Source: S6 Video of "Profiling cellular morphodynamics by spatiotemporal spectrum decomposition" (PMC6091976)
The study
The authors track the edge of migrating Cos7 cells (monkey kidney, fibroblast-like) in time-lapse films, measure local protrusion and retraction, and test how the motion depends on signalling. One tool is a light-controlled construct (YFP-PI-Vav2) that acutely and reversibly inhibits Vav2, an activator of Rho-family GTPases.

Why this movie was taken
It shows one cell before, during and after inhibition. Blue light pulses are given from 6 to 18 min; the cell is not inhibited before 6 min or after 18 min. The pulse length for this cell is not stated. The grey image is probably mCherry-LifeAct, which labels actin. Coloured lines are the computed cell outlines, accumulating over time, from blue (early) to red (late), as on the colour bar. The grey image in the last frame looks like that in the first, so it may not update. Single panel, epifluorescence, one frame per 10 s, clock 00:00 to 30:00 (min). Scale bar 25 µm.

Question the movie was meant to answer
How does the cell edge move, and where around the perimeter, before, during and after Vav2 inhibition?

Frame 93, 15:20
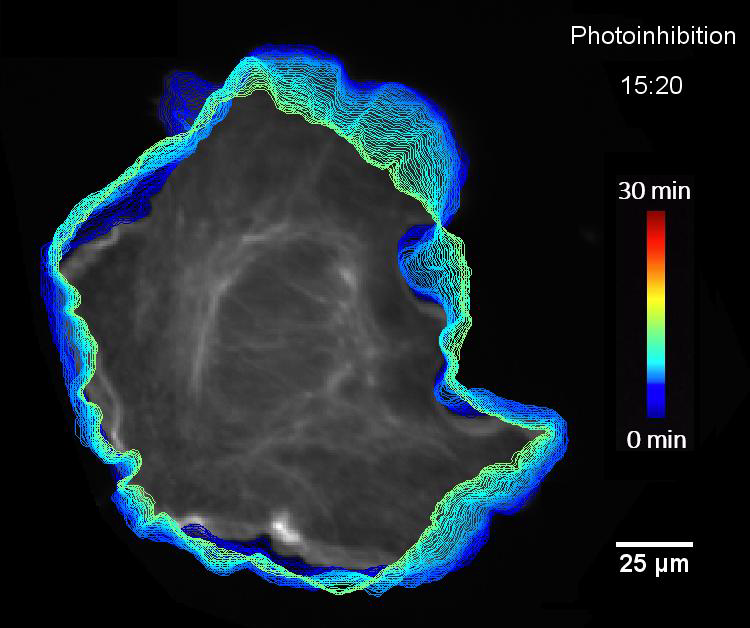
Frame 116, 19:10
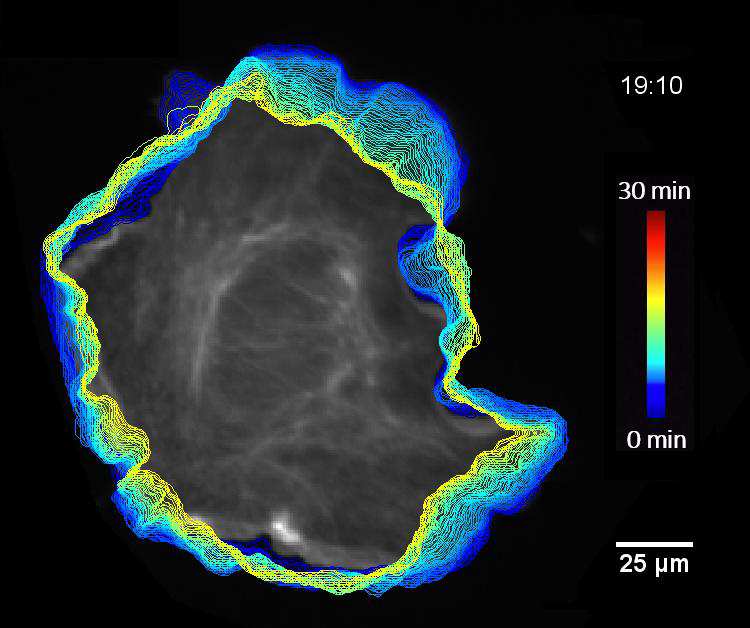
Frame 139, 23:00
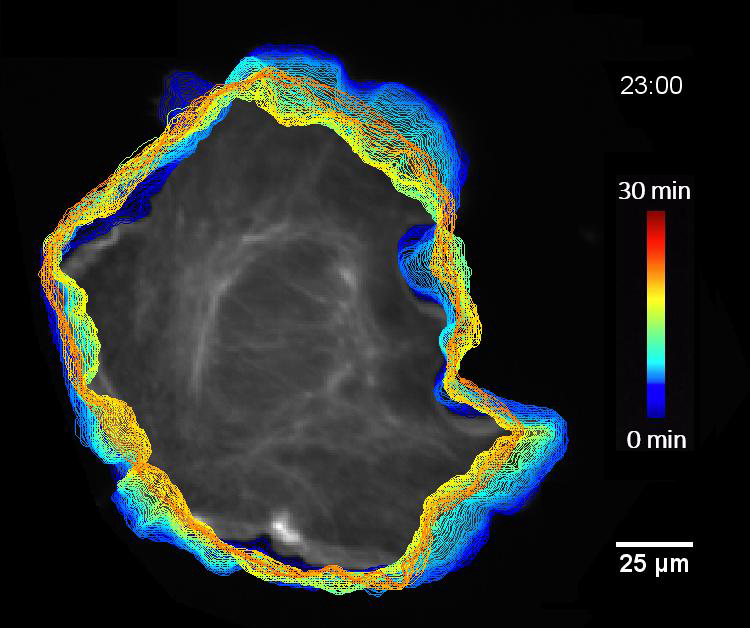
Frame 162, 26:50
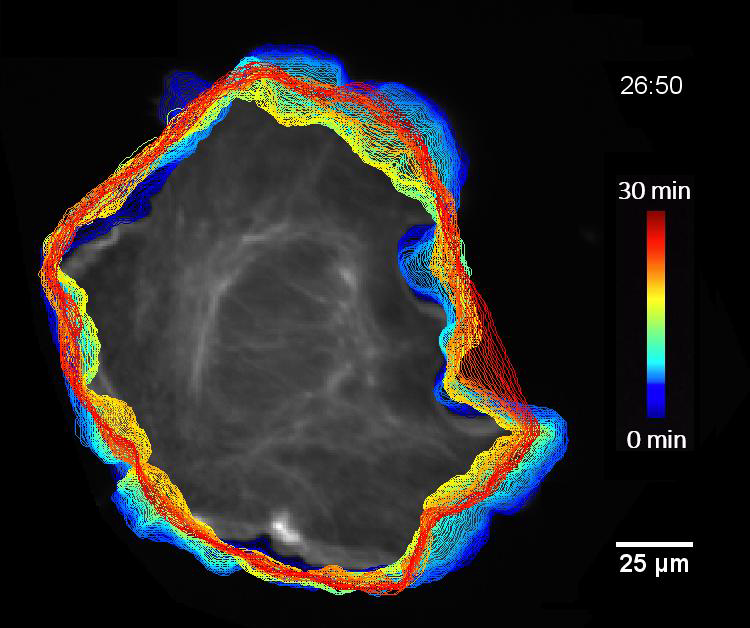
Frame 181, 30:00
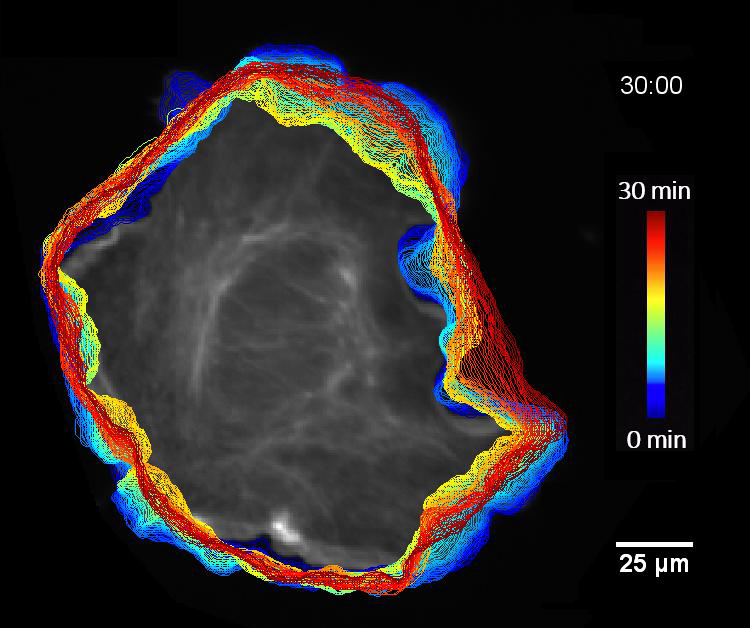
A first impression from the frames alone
The quietest concave corner becomes the fastest protruding edge, with a nearly straight front, about six minutes after release. Seen: this corner barely moves until about 24:00, then advances 15-20 µm as a series of almost straight outlines spanning the bulge and the far lobe, beyond any earlier boundary, bowing outward only near the end. Ordinary recovery would restore lost ground, but this ground was never held. A straight front is unusual for freely branching lamellipodia and suggests line tension between two attachment points. Inference: candidates are Rac1 overshoot, curvature-sensitive actin assembly, or an unattached sheet bridging the concavity. The delay after release leaves spontaneous spreading open.

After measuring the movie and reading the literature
A dent in the cell edge fills straight
In one cell, after a light-blocked motility signal was restored, one inward corner filled with an almost straight front and took nearly all the ground the cell newly gained, but a neighbouring notch had filled while the signal was still blocked and the one other blocked cell showed no such event, so nothing ties the filling specifically to release.

The tests that would settle the cause cannot be run: the movie's grey image is frozen, and adhesions, myosin and Rac1 were not imaged in this cell. What follows is one event in one cell.

The corner between the right-hand bulge and the far lobe does fill late, with a strikingly straight front. Of 539 µm2 that the cell covers at the end but had not covered before about 23 min, 98% is one patch at that corner. From 24.3 to 26.3 min it is the fastest part of the perimeter (mean 3.4, maximum 4.9 µm/min; elsewhere near zero on average), and at 26-27 min its outline sags only 1-2.5 µm from a 45 µm chord. Faster bursts occurred elsewhere at 18-20 min. The corner began to move about 20-22 min, partly regaining ground held at 15 min, and it was not always the quietest site.

Raw actin stills printed in the paper show the corner concave and actin-rimmed at 24 min, and a nearly straight, actin-rimmed right side at 30 min. The straight front is therefore real cell edge and not outline smoothing. The stills cannot show attachment or separate a thin cable from a lamellipodial rim.

Is filling tied to release? Of this cell's two deep concavities, one, the notch above, filled between 6 and 14 min, with Vav2 inhibited and the cell shrinking. But the other, this corner, lost ground early in inhibition, and the notch gave back part of its gain after 14 min. In the only other inhibited cell, post-release bursts sat on convex corners; in an uninhibited migrating cell the outline grew more indented. Neither offers a comparable corner, so repetition is untested. My curvature test gives no clean rule: it is negative in 14 of 15 windows over three cells, but so is its time-reversed control, and I no longer use it as support.

I favour an ordinary actin-rimmed protrusion filling a bay between two salients under edge tension (about 55%; tension inferred), with late arrival of the general post-release protrusion the main rival (28%). A Rac1 overshoot specific to concave sites is unsupported. The authors report protrusion returning around the whole perimeter, and their Fig 6A shows the fill without comment; Fig 3 gives only the light protocol and pooled spectra. The nearest opened work describes tension-driven advance of concave epithelial fronts. What remains new is small: one bay filled during Vav2 inhibition, of unknown completeness, and another after it.

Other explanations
1. General post-release protrusion reaching this corner late: 28%, and likely contributory. For: area regrows from 15485 (20 min) to 18383 µm2; the paper reports protrusion around the whole perimeter; the corner itself was not filling during inhibition. Against as sole cause: it does not explain the straight front, and the notch filled under inhibition.
2. Unattached sheet or actin cable bridging the bay: 12%. For: 1-2.5 µm sag on a 45 µm chord. Against: a LifeAct rim rather than one clear cable at 30 min. Attachment not imaged, so not excluded.
3. Rac1 overshoot specific to concave sites: 3%. Against: S7 post-release bursts are on convex corners, 1 of 1 other inhibited cell. Rac1 was not measured in this cell.
4. Segmentation closing, smoothing or drift: 2%. Against: 529 µm2 over 6 min, visible in raw stills. Drift could not be measured against the background, which is static.

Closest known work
Nearest opened: PMC10482382 (passages): tension-driven actin cables advance concave fronts while convex fronts crawl. Same: a concave edge between salients advances. Differs: MDCK colonies and modelling; no light control; no cable shown here.
PMC9033267 (passages opened): edge-shape fluctuations relax as a property of branched actin growth; HL-60, micron and second scales.
Abstracts only: PMC12527913 (curvature-dependent closure of epithelial gaps), PMC10499897 (Snx33 restrains actin at inward curvature, the opposite tendency), PMC7511357 (bridging matrix gaps).
PMC6091976 (source, passages opened): displays the fill without comment.
Left as new: only the timing against Vav2 inhibition in one Cos7 cell, one bay filling during it and one after it.

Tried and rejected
First polar tracing failed at the lobe, which is not star-shaped from that centre; centre moved. Checks printed nothing and a check failed; none supports a claim. Concavity as a predictor of post-release protrusion: not general, sign reversed in S7 at 18-24 min. Curvature correlation as evidence of dent-filling: withdrawn as support, because the time-reversed test is negative in 14 of 15 windows and the circular-shift p values use neighbouring, non-independent shifts. Smoothing artefact: rejected with raw Fig 6A.

